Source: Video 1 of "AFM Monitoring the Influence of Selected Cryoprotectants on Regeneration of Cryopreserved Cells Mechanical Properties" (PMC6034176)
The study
The authors freeze mouse embryonic fibroblasts in medium containing either DMSO, which enters cells, or polyethylene glycol (PEG 1500), which does not. After thawing they follow cell stiffness by atomic force microscopy and the actin cytoskeleton by fluorescence.

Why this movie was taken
It is live confocal imaging of actin in thawed cells. Cells were labelled with SiR-actin, a far-red dye for filamentous actin, shown here in green. Thawed cells had about 30 min to attach, then a medium change and 10 min more in the incubator before imaging at 37°C and 5% CO2 with a 40x oil objective. Single panel; one frame every 3 min; the printed clock (read as hours:minutes) runs from 00:00 to 06:03. No scale bar is visible. The available caption does not name the cryoprotectant; DMSO is likely from file order, but this is unsure.

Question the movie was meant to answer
What do the cell's shape and the arrangement of its actin look like over the hours after thawing, and do they change?

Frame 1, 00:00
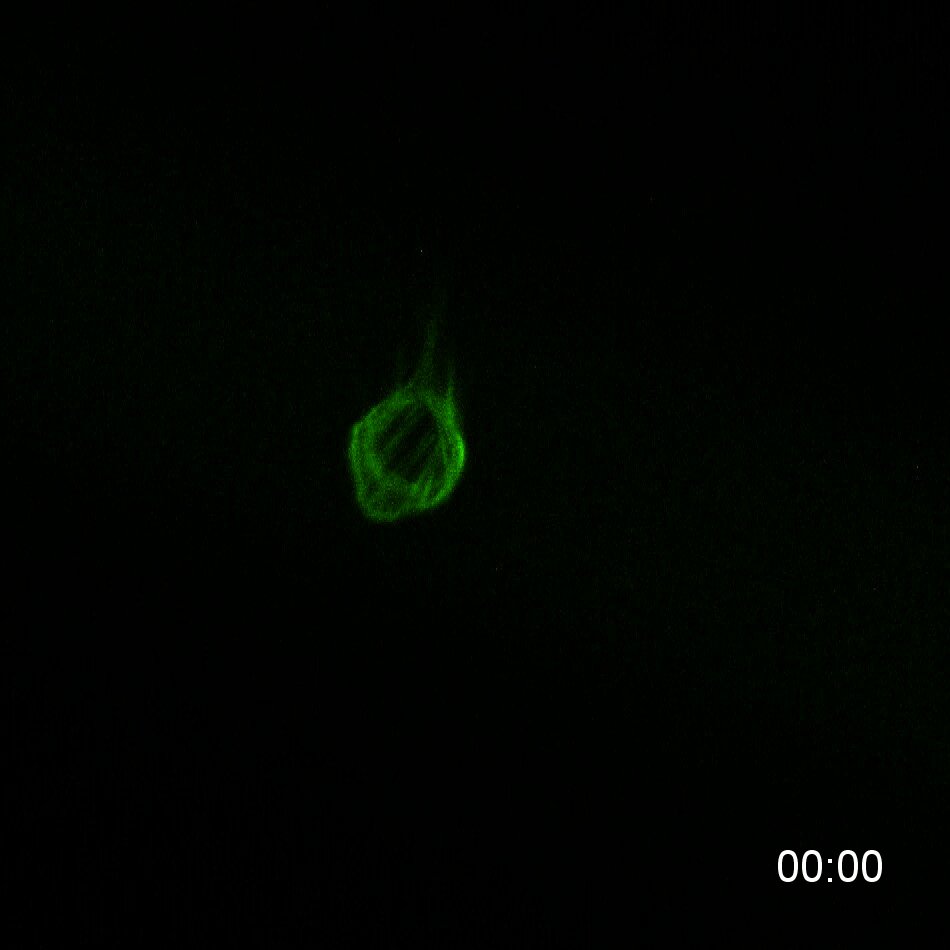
This fibroblast is rebuilding its grip on the substrate after thawing, and it already has an organised actin skeleton less than an hour after plating. In fibroblasts generally, a thin actin cortex under the membrane resists deformation, myosin II-loaded stress fibres pull between focal adhesions, and branched actin at the edge pushes protrusions outward. Together these set cell shape and much of the stiffness that AFM measures. Freezing can damage this system through ice, osmotic shrinkage and cold, so the movie asks whether filaments and shape recover, hold or deteriorate over six hours.

SiR-actin reports filaments, not free monomer. Here they concentrate in a thick peripheral band around a compact, slightly angular cell body. Parallel bundles cross a dim oval, which is probably the nuclear region with stress fibres passing over or under it; some intact contractile structure therefore either survived thawing or re-formed quickly. One tapering, fainter extension with fine fibres leaves the body, so the cell is attached and no longer simply round. A single frame cannot tell whether this is an advancing protrusion or a retracting tail. No broad, flat lamella is evident, suggesting that spreading is incomplete. SiR-actin derives from jasplakinolide, so the probe itself may somewhat stabilise these filaments.

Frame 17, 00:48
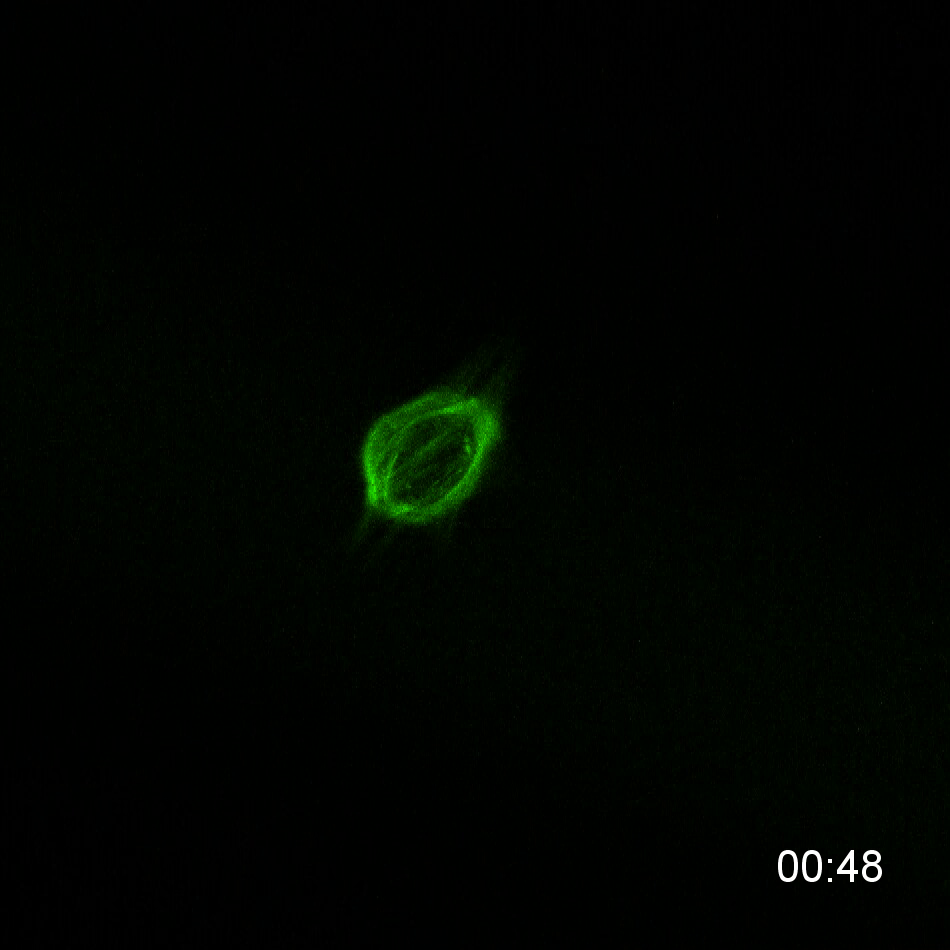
The fibroblast loses its single extension and becomes bipolar. The process still holds at 00:03, but by 00:06 it has collapsed to a stub that flattens into the rounding body by about 00:15. So sudden a loss suggests that its adhesions gave way under myosin pull rather than being taken apart slowly, though neither is labelled. New, very faint fibres appear at the shoulder beside the lost process from about 00:09 and at the opposite end from about 00:18; by 00:39 both tufts are clear and the body has lengthened between them into a spindle-like oval.

The new axis roughly matches the parallel bundles already crossing the cell at 00:00, so the existing contractile array may have guided where protrusions took hold. In spreading fibroblasts generally, opposed adhesions let stress fibres build tension, which reinforces both adhesion and alignment. That would fit here. The peripheral band persists and now surrounds a sharper inner oval, probably actin bordering the nucleus. The cell covers only about a fifth more area than at the start, yet its total SiR-actin signal rises by about half. Continuing dye uptake could do this as well as new filaments, so brightness alone does not show actin recovery.

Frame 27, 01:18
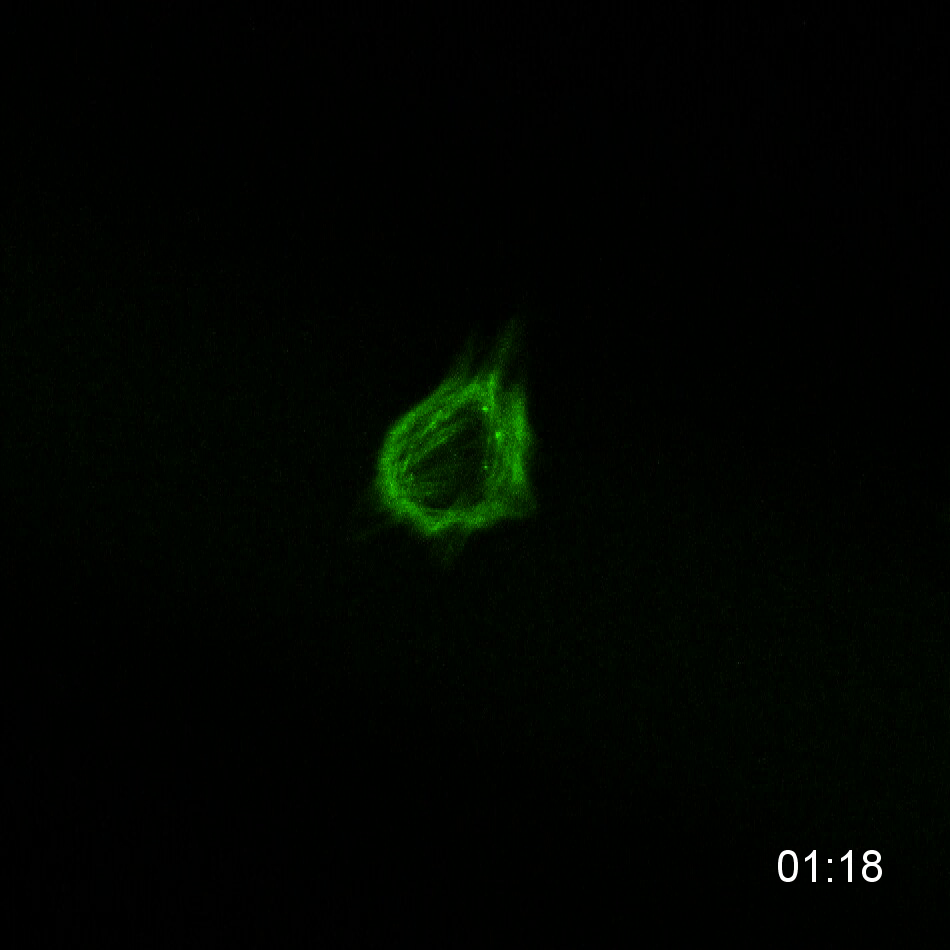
The fibroblast does not settle into the bipolar form. It spreads sideways, then becomes polygonal with one dominant end. From 00:51 a faint fringe leaves the flank beside the nuclear region, and by 00:57 that flank has bulged outward and its actin band has broadened into looser, layered fibres. This is consistent with new actin assembly at that edge, though flattening into the focal plane could add to the effect. The tuft at one pole has shrunk by about 01:03, and from 01:06 the fibres at the other lengthen into distinct spikes. By 01:18 a second corner and a small new tuft have formed.

The edge between the two main corners is now nearly straight and lined with actin. In fibroblasts generally, contractile bundles pull the edge taut between adhesions, so new anchorage at these corners is likely. The bipolar axis was therefore transient, although oblique bundles still cross the central region. Small actin foci persist along one side of the nuclear region; they may be bundle nodes or vesicle-associated actin, but dye aggregates are possible.

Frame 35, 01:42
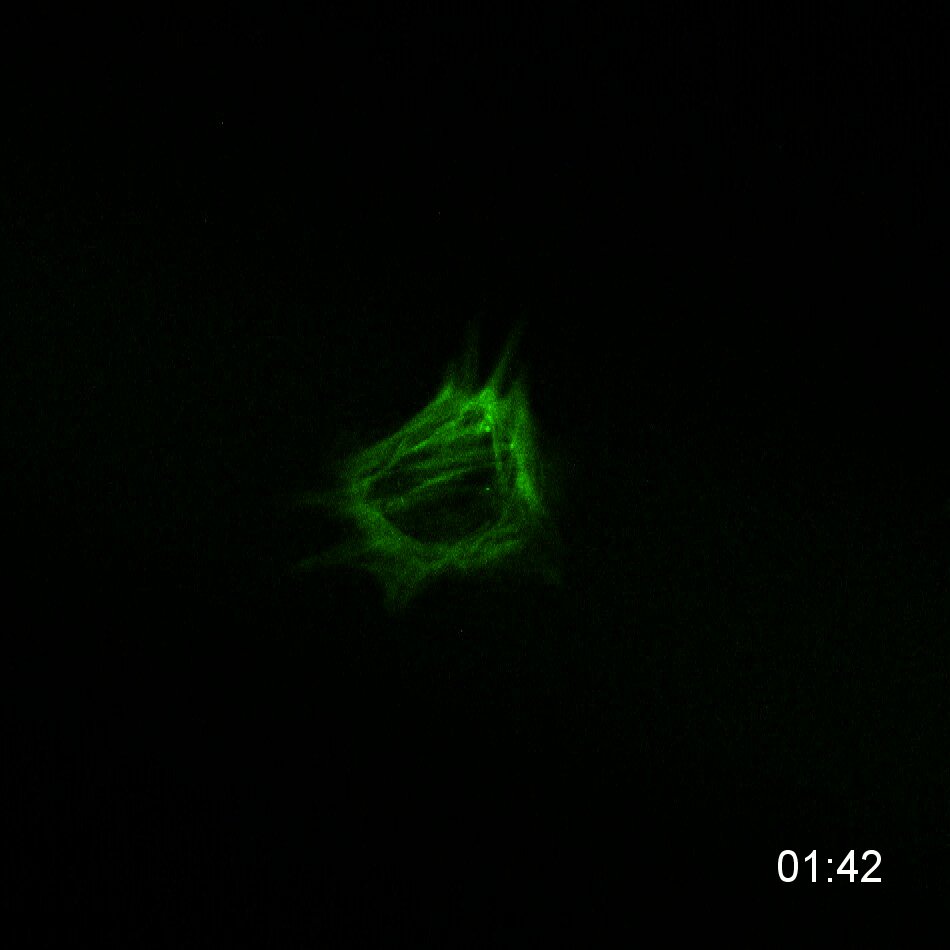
The fibroblast now spreads in earnest, anchoring in several directions and converting its rounded actin rim into a web of bundles. The dominant pole lengthens its spikes until about 01:33, after which they begin to shorten, while faint fibres lengthen on the opposite flank from about 01:24. From 01:33 to 01:42 that flank is drawn out into a broad, multi-spiked corner, and another protrusion forms beside it. Edges between corners become straight or concave, as expected when contractile actin pulls between discrete adhesions, though these are unlabelled.

The central bundles become fewer, thicker and more transverse, running from the new corner toward the dominant pole and far edge. Existing filaments have probably been merged and realigned by myosin along the new tension axis. The peripheral band dims as the cell area grows by about half, but the cell's total SiR-actin signal still rises. Flattening and redistribution of actin therefore explain the dimming better than bleaching. Bright foci gather at the base of the dominant pole where bundles converge, which favours bundle nodes.

The taut edge noted at 01:18 bulged by 01:27 before its corner re-formed, so that anchorage was not yet stable.

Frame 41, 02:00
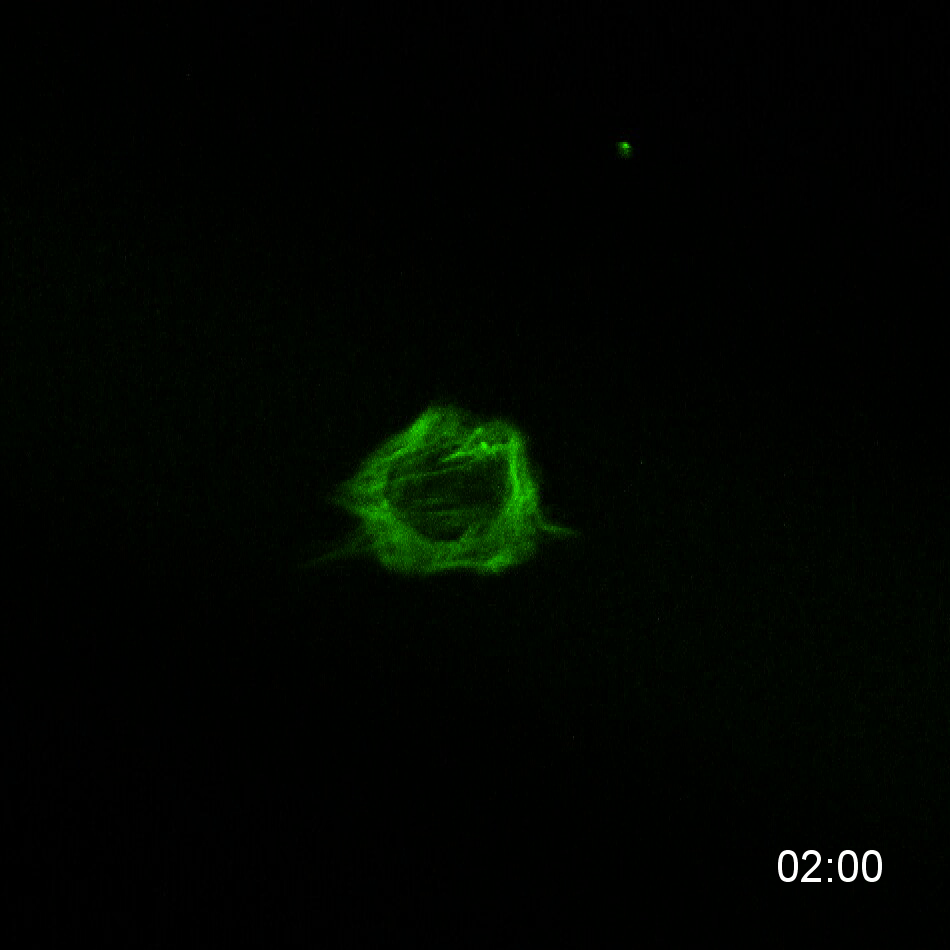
The fibroblast loses its new anchorage and contracts back to a compact body, so calling 01:42 spreading "in earnest" was premature. The dominant pole fails first: its several spikes reduce to one process by 01:45, which lengthens once more at 01:51, then shortens quickly and is gone by 02:00. A faint, narrow fringe lies along the flank beside it from 01:45 to 01:51, probably a thin lamella, and does not last. The multi-spiked corners on the opposite flank also draw in, mostly after 01:51, leaving a few thin processes, including a new one on one side from 01:54.

With load concentrated on fewer attachments, myosin pull probably exceeded what the remaining adhesions could bear, though neither is labelled. The central bundles become thinner and fainter over the nuclear region, as expected if they lose tension when their anchors release, although a focus change as the cell rounds could contribute. Meanwhile the peripheral band thickens and brightens again while the cell's total signal hardly changes, so actin filaments are redistributing with cell shape. The foci persist where bundles still end, beside the lost pole.

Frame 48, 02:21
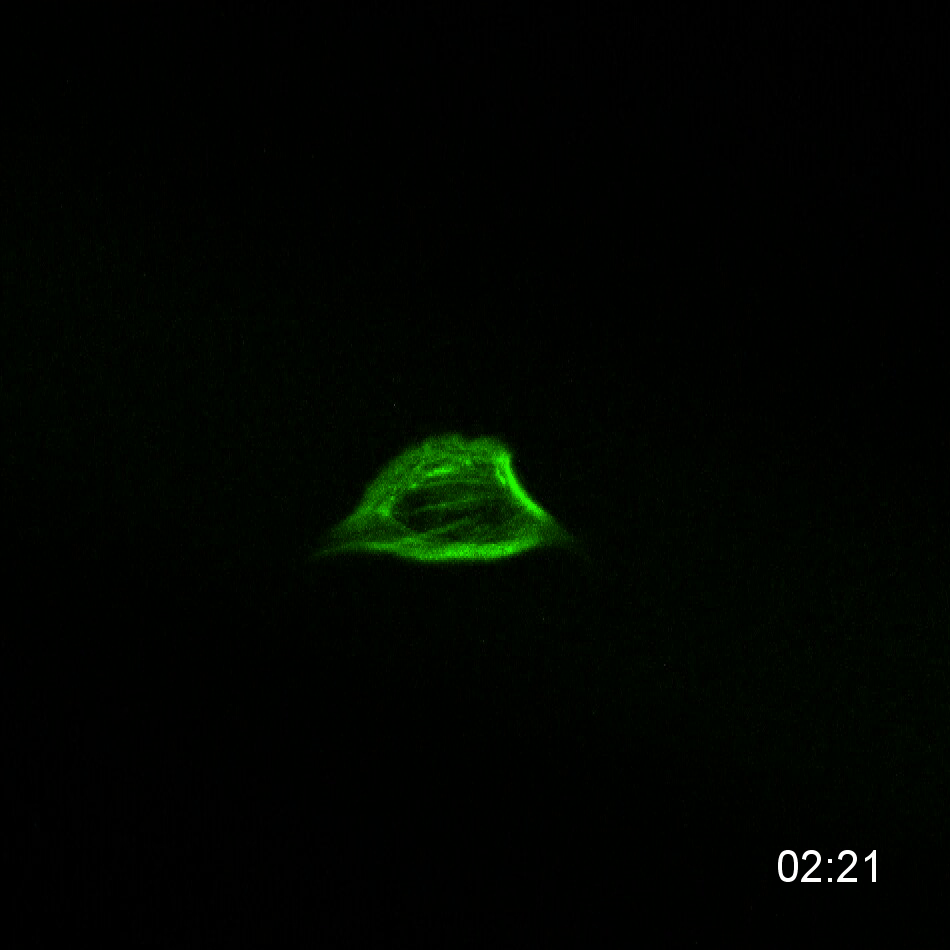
The fibroblast becomes bipolar again by building on two thin processes left after the contraction, so these were working anchors rather than just remnants. Their tips stay nearly the same distance apart while their bases widen and fill with actin, and the body narrows across this axis. The cell is therefore reshaping between held ends, not gaining spread area.

Actin condenses along the edges joining the anchors. From 02:06 the diffuse rim on one long side tightens into a thick arc, and by 02:12 a strong concave bundle runs from the opposite corner to one anchor. Myosin probably compacts cortical filaments into these bundles under tension; the concave edge fits this best. An inner branch along the nuclear border shortens after 02:15, perhaps merging with that bundle.

The nuclear region is squeezed from round to lens-shaped, with oblique bundles still crossing it. The foci shrink and lose their cluster as a bundle forms along that nuclear margin, which favours bundle nodes over dye aggregates.

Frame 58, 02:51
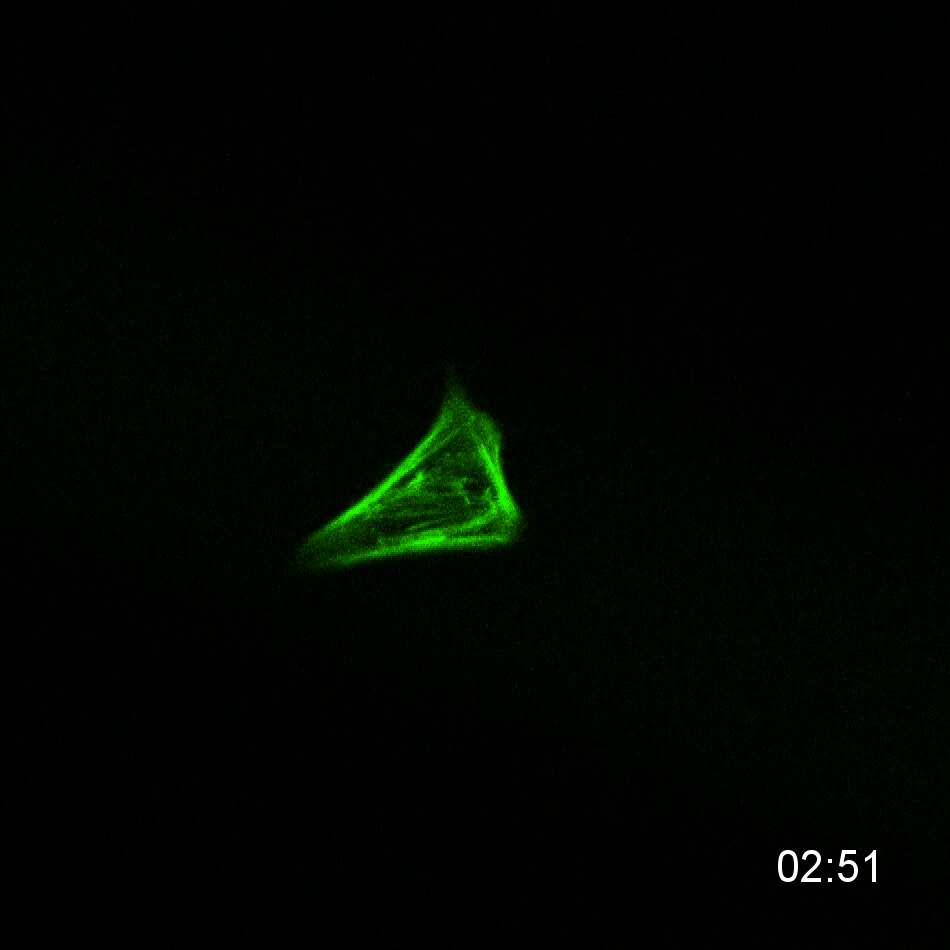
The fibroblast converts its bipolar form into a tense triangle by adding a third anchor, while one of the two existing ones starts to give way. A faint spike leaves the bulging flank at 02:30 and is a broad-based corner by 02:36. The rounded rim beside it is then replaced by straight or concave bundles running corner to corner, which suggests that the tip holds against myosin pull, though adhesions are unlabelled.

After 02:30 the corner next to the strong concave bundle blunts and creeps inward, so the 02:21 note overrated that anchor. This gradual retreat suggests slipping or disassembling adhesion rather than sudden release. The opposite corner shortens briefly by 02:42, then re-extends.

Between the new and yielding corners, diffuse actin bulges beyond the bundle by 02:42, probably a small protrusion. The clear oval nuclear outline gives way to parallel bundles, consistent with flattening or a focal shift. Irregular actin patches gather near the yielding corner by 02:51, perhaps bundles collapsing as tension falls there; vesicle-associated actin remains possible.

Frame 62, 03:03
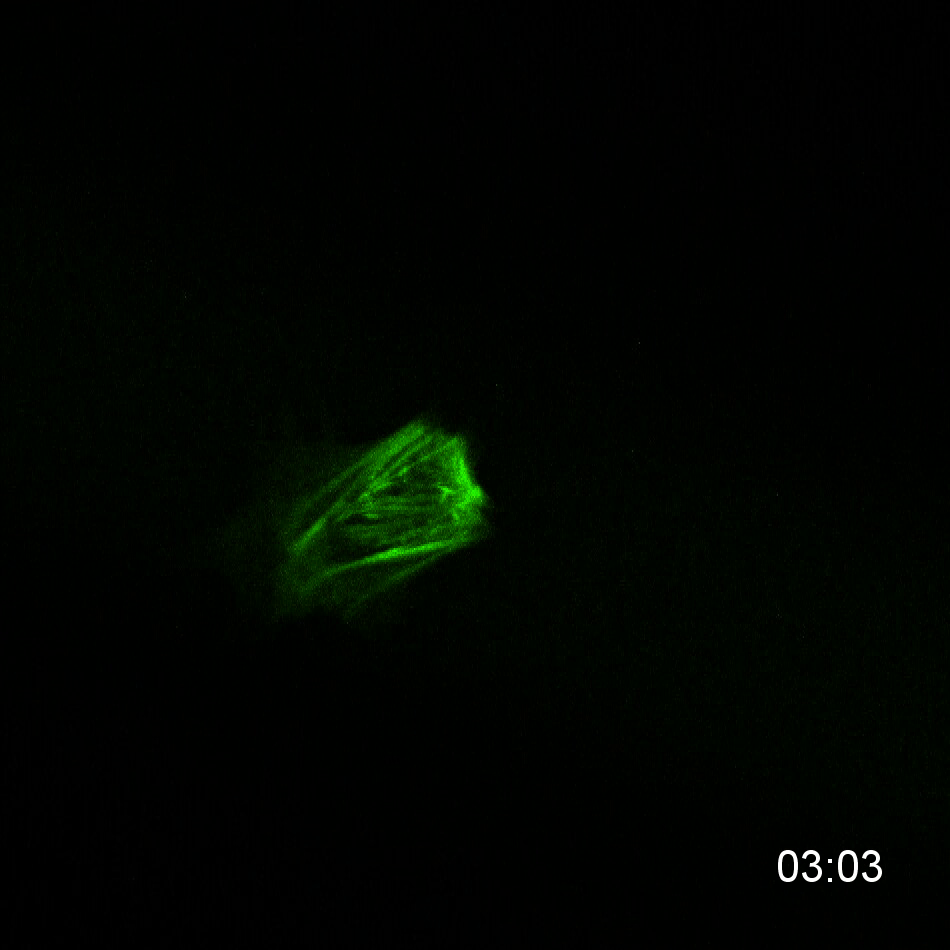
The fibroblast breaks its three-cornered standoff and polarises, pushing out its first broad, thin lamella from the corner opposite the yielding one. The triangle holds until 02:57, when faint actin first appears beyond that corner. By 03:00 this has fanned out past both edge bundles, and by 03:03 it is a wide, dim sheet, consistent with a sparse branched network, probably Arp2/3-driven, in a thin lamella.

The third corner loses its thin tip between 02:57 and 03:00 and then draws in, so the anchor credited at 02:51 was short-lived. The fan started before this release. The yielding corner, however, had already been creeping inward for about 25 minutes, so a slow loss of rear grip came before the fan and may have favoured it. The long edge bundle separates into several parallel fibres, and former edge bundles now lie inside the spreading margin, pointing into the fan.

Behind them, the yielding side advances toward the fan and condenses into a bright, notched edge, as a contractile rear would. This suggests the start of directed movement, but the cell body has shifted only slightly.

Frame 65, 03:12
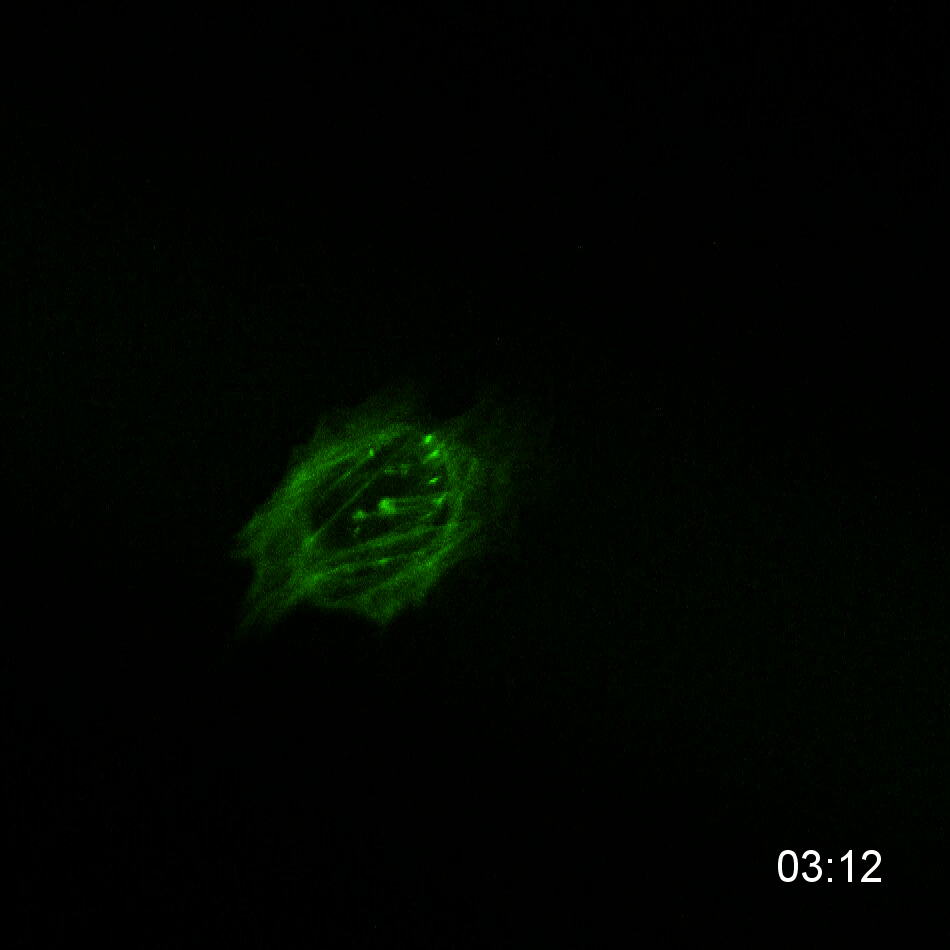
The fibroblast abandons its front–rear polarity and spreads outward on nearly all sides, so the contractile "rear" proposed at 03:03 did not hold. Its bright, notched edge loosens at 03:06, and by 03:09 faint actin extends beyond it. By 03:12 this is a thin, ragged lamella. The original fan gains fine ribs and spiky corners but stops advancing after 03:06 and has begun to draw back by 03:12, so the balance of protrusion is already tipping toward the former rear.

Inside, the cell takes apart its tension array. The thick edge bundles thin and fade, and several bundles over the probable nuclear region shorten to streaks, then bright foci, some still trailing a fibre toward the former rear. Myosin probably pulls released bundles into these clumps while their filaments disassemble, which supports the collapsing-bundle reading from 02:51. Bundles arching out of the focal plane could look similar, and SiR-actin itself can condense F-actin into bright aggregates in other cells (PMC12684325). Freed actin may feed the new margin. Curved fibres now ring the dim oval, resembling the transverse arcs of spreading fibroblasts, and lower oblique bundles still cross the cell.

